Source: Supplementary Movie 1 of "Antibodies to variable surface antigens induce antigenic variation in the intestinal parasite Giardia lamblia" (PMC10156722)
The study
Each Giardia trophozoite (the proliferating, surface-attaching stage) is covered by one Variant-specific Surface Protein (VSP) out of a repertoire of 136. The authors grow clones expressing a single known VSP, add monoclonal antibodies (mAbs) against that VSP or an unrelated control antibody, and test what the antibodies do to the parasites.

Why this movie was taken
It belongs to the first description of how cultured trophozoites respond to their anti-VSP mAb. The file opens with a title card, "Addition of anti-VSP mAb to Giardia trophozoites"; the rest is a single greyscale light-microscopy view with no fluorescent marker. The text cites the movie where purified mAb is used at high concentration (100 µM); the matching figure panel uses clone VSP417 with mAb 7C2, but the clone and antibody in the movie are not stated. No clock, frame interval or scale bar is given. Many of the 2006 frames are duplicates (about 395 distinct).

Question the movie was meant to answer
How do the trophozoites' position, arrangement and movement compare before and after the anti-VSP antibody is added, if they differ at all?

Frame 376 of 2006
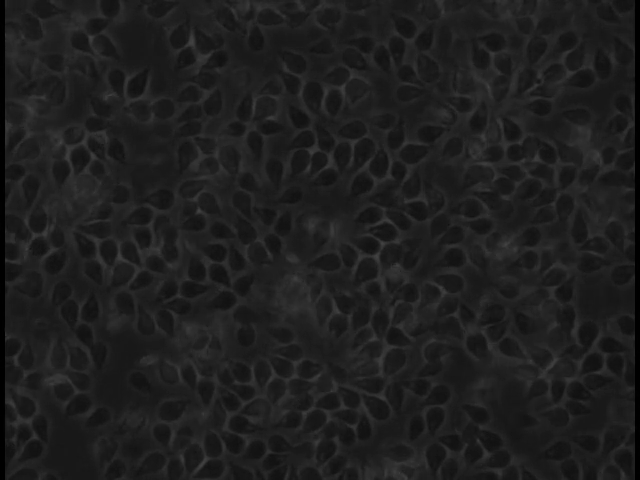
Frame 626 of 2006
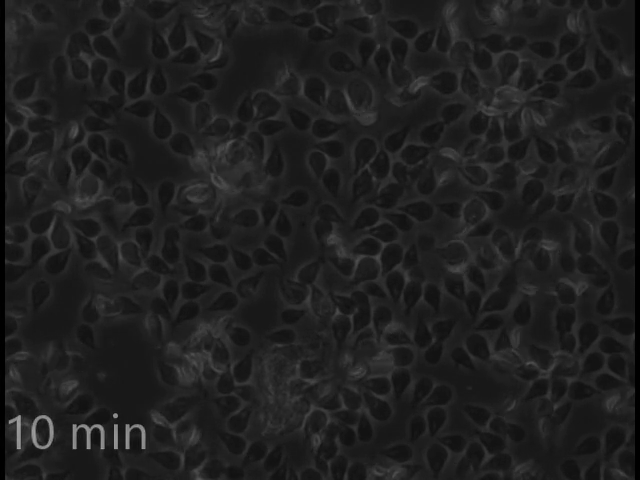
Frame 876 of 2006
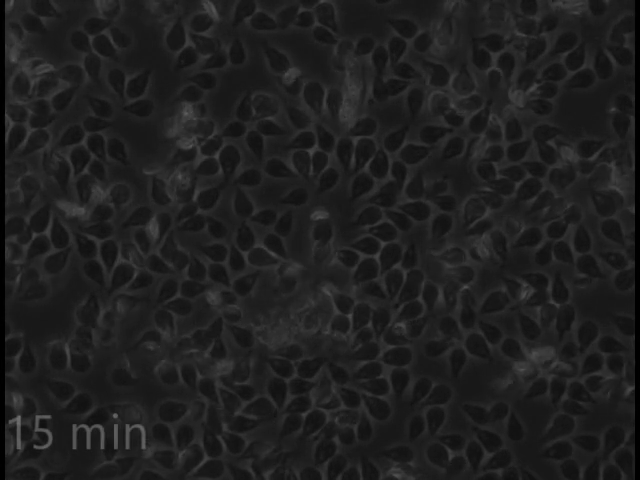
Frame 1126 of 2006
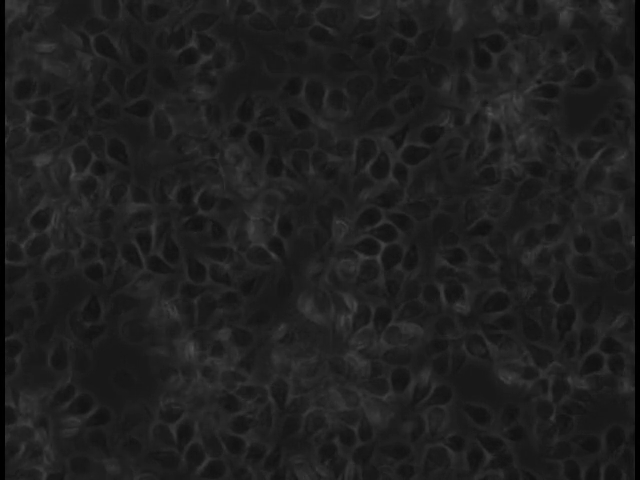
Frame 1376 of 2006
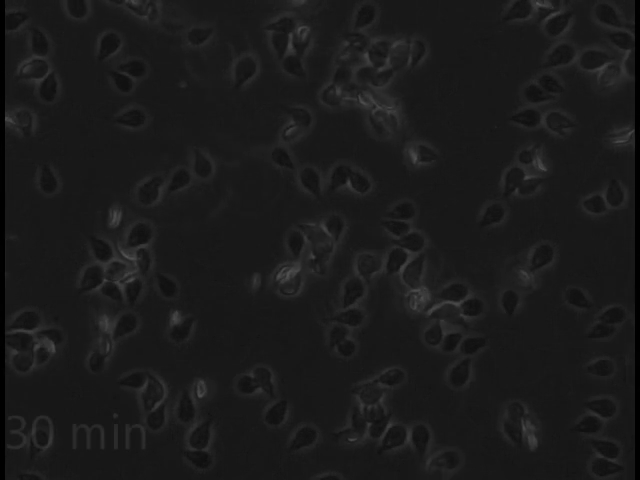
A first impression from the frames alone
The 10 and 15 min clips appear to be exchanged, which would make clumping steady instead of reversing. Seen: in label order, the rounded heap disappears, the bare patch is partly refilled and the granular mass moves backward at 15 min, before all return larger at 20 min. In the order 5, '15', '10', 20, the heaps and clearings grow steadily and the granular mass moves one way. The earlier notes also found more recurring settled cells between 5 and '15' (about 30%) than between 5 and '10' (12-17%). Inference: dispersed cells would hardly regain their former places, so a labelling or editing error is simpler than break-up and re-clumping. This matters to anyone who measures kinetics from the movie.

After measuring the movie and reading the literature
The movie's 10 and 15 minute clips look swapped
In the one field filmed from 5 to 20 minutes, parasites that stay in place indicate that the "15 min" clip was probably filmed before the "10 min" clip, so the apparent loosening and re-forming of clumps is most likely an editing or labelling error.

When an antibody makes Giardia trophozoites clump, do the clumps build steadily, or loosen and re-form? By its labels the movie suggests the second: heaps present at 10 min shrink at 15 min and return larger at 20 min. The first reader proposed that the two clips are exchanged. Original timestamps, which would decide it, are not available; the pixels support the proposal for this one field.

The 5 to 20 min clips share a field within 3 pixels. Attached cells that keep place and angle act as a clock. Of 295 cells at 5 min, 62 recur only in the "15 min" clip and 13 only in the "10 min" clip. Of 198 at 20 min, 26 recur only in "10" and 6 only in "15". So "15" is nearer 5 min and "10" nearer 20 min. Heaps could mimic this by hiding cells, so I kept only cells away from heaps in every clip: 24 against 7 of 147 from 5 min, and 14 against 2 of 104 from 20 min. The ranking held in 36 of 36 settings, and 5, 15, 10, 20 won 4000 of 4000 block resamples. The end of "15" also resembles the start of "10" more than the reverse, though only just beyond error. Reordered, bright heap area rises (0.8, 1.9, 2.9, 4.8%) and settled cells fall (340, 317, 290, 232) steadily.

Some results do not help. The smallest heap-free subsets from 5 min are near ties at the looser threshold. One quadrant disagrees for the 20 min comparison. Clearings are too weak, tracking of the granular mass failed, and complete reversal of the series ties by construction.

The paper does not discuss clip order. Its Fig. 1b "0.5h" still comes from this field and matches 73, 78, 51 and 31 of 91 hand-read cells in the 5, "15", "10" and 20 min clips, so it sits beside 5 and "15". Its half-hour caption conflicts with the movie. The movie's "30 min" clip is another field and matches Fig. 1c "0.5h" in 32 of 43 cells; that panel is captioned 50 nM, the movie 100 µM. I cannot tell which captions are wrong or why.

Inference: exchange of clips or captions is about 92% likely. The paper's claim of rapid clumping is unaffected. Minute-scale kinetics should not be taken from these labels, and the drop in cells from 20 to 30 min compares two fields.

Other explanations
1. Printed order right; clumps really loosen at 15 min and re-form (about 0.05). For: the paper reports transient agglutination, but at 50 nM over 72 h. Against: cells would have to return to the same place and angle; 62 of 295 show the lost-and-back pattern against 13 the opposite, 24 against 7 of 147 away from heaps; direction has the wrong sign.

2. Whole series reversed, 20, 10, 15, 5 (about 0.01). Similarity alone cannot exclude it, as it ties by construction; it needs every clip played backwards and conflicts with the caption that aggregates form. Swimming direction was not tested.

3. Heaps, not time, drive the similarity: heaps hide cells in "10" and make "10" resemble 20 (about 0.01 as the full account). For: effect shrinks to near ties in the smallest subsets from 5 min. Against: it persists with heaps excluded at n=147, 103 (from 5) and n=104, 71, 47 (from 20).

4. Clips from different fields, drift, focus or cross-fade (about 0.01). Against: at most 3 px offset, contrast SD 8.5-8.9 in 5, 10 and 15, fades excluded. True only of the 30 min clip.

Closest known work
Nearest: PMC10156722 (opened, the source). Same experiment; reports rapid lasting agglutination at 100 µM and transient agglutination at 50 nM. What is left as new is only a correction: the probable order of two clips, and the mismatch of movie and Fig. 1 captions. No new biology.
PMC5707882 (opened by keyword): anti-VSP sera and intestinal fluids agglutinate trophozoites; end-point assay after 1 h at 4 °C, no time series.
PMC4209855 (opened by keyword): no match for agglutination, detachment or aggregation.
PMC7066823, PMC6341118, PMC2996952: abstract openings only; VSP biology.
Two searches found no correction of this article in this index. One search on ordering shuffled frames found nothing relevant.

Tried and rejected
Flicker tracking of the granular mass failed: it locked onto single swimming cells. Clearings are too weak to order the clips. Direction test does not decide 10-20 or 15-20. The 30 min clip cannot extend the series. Figure files are not in the sandbox, so panels were matched by unblinded hand-read points with mirrored controls. Smallest heap-free subsets give near ties from 5 min. Swimming direction, which would break the whole-series reversal tie, was not measured.

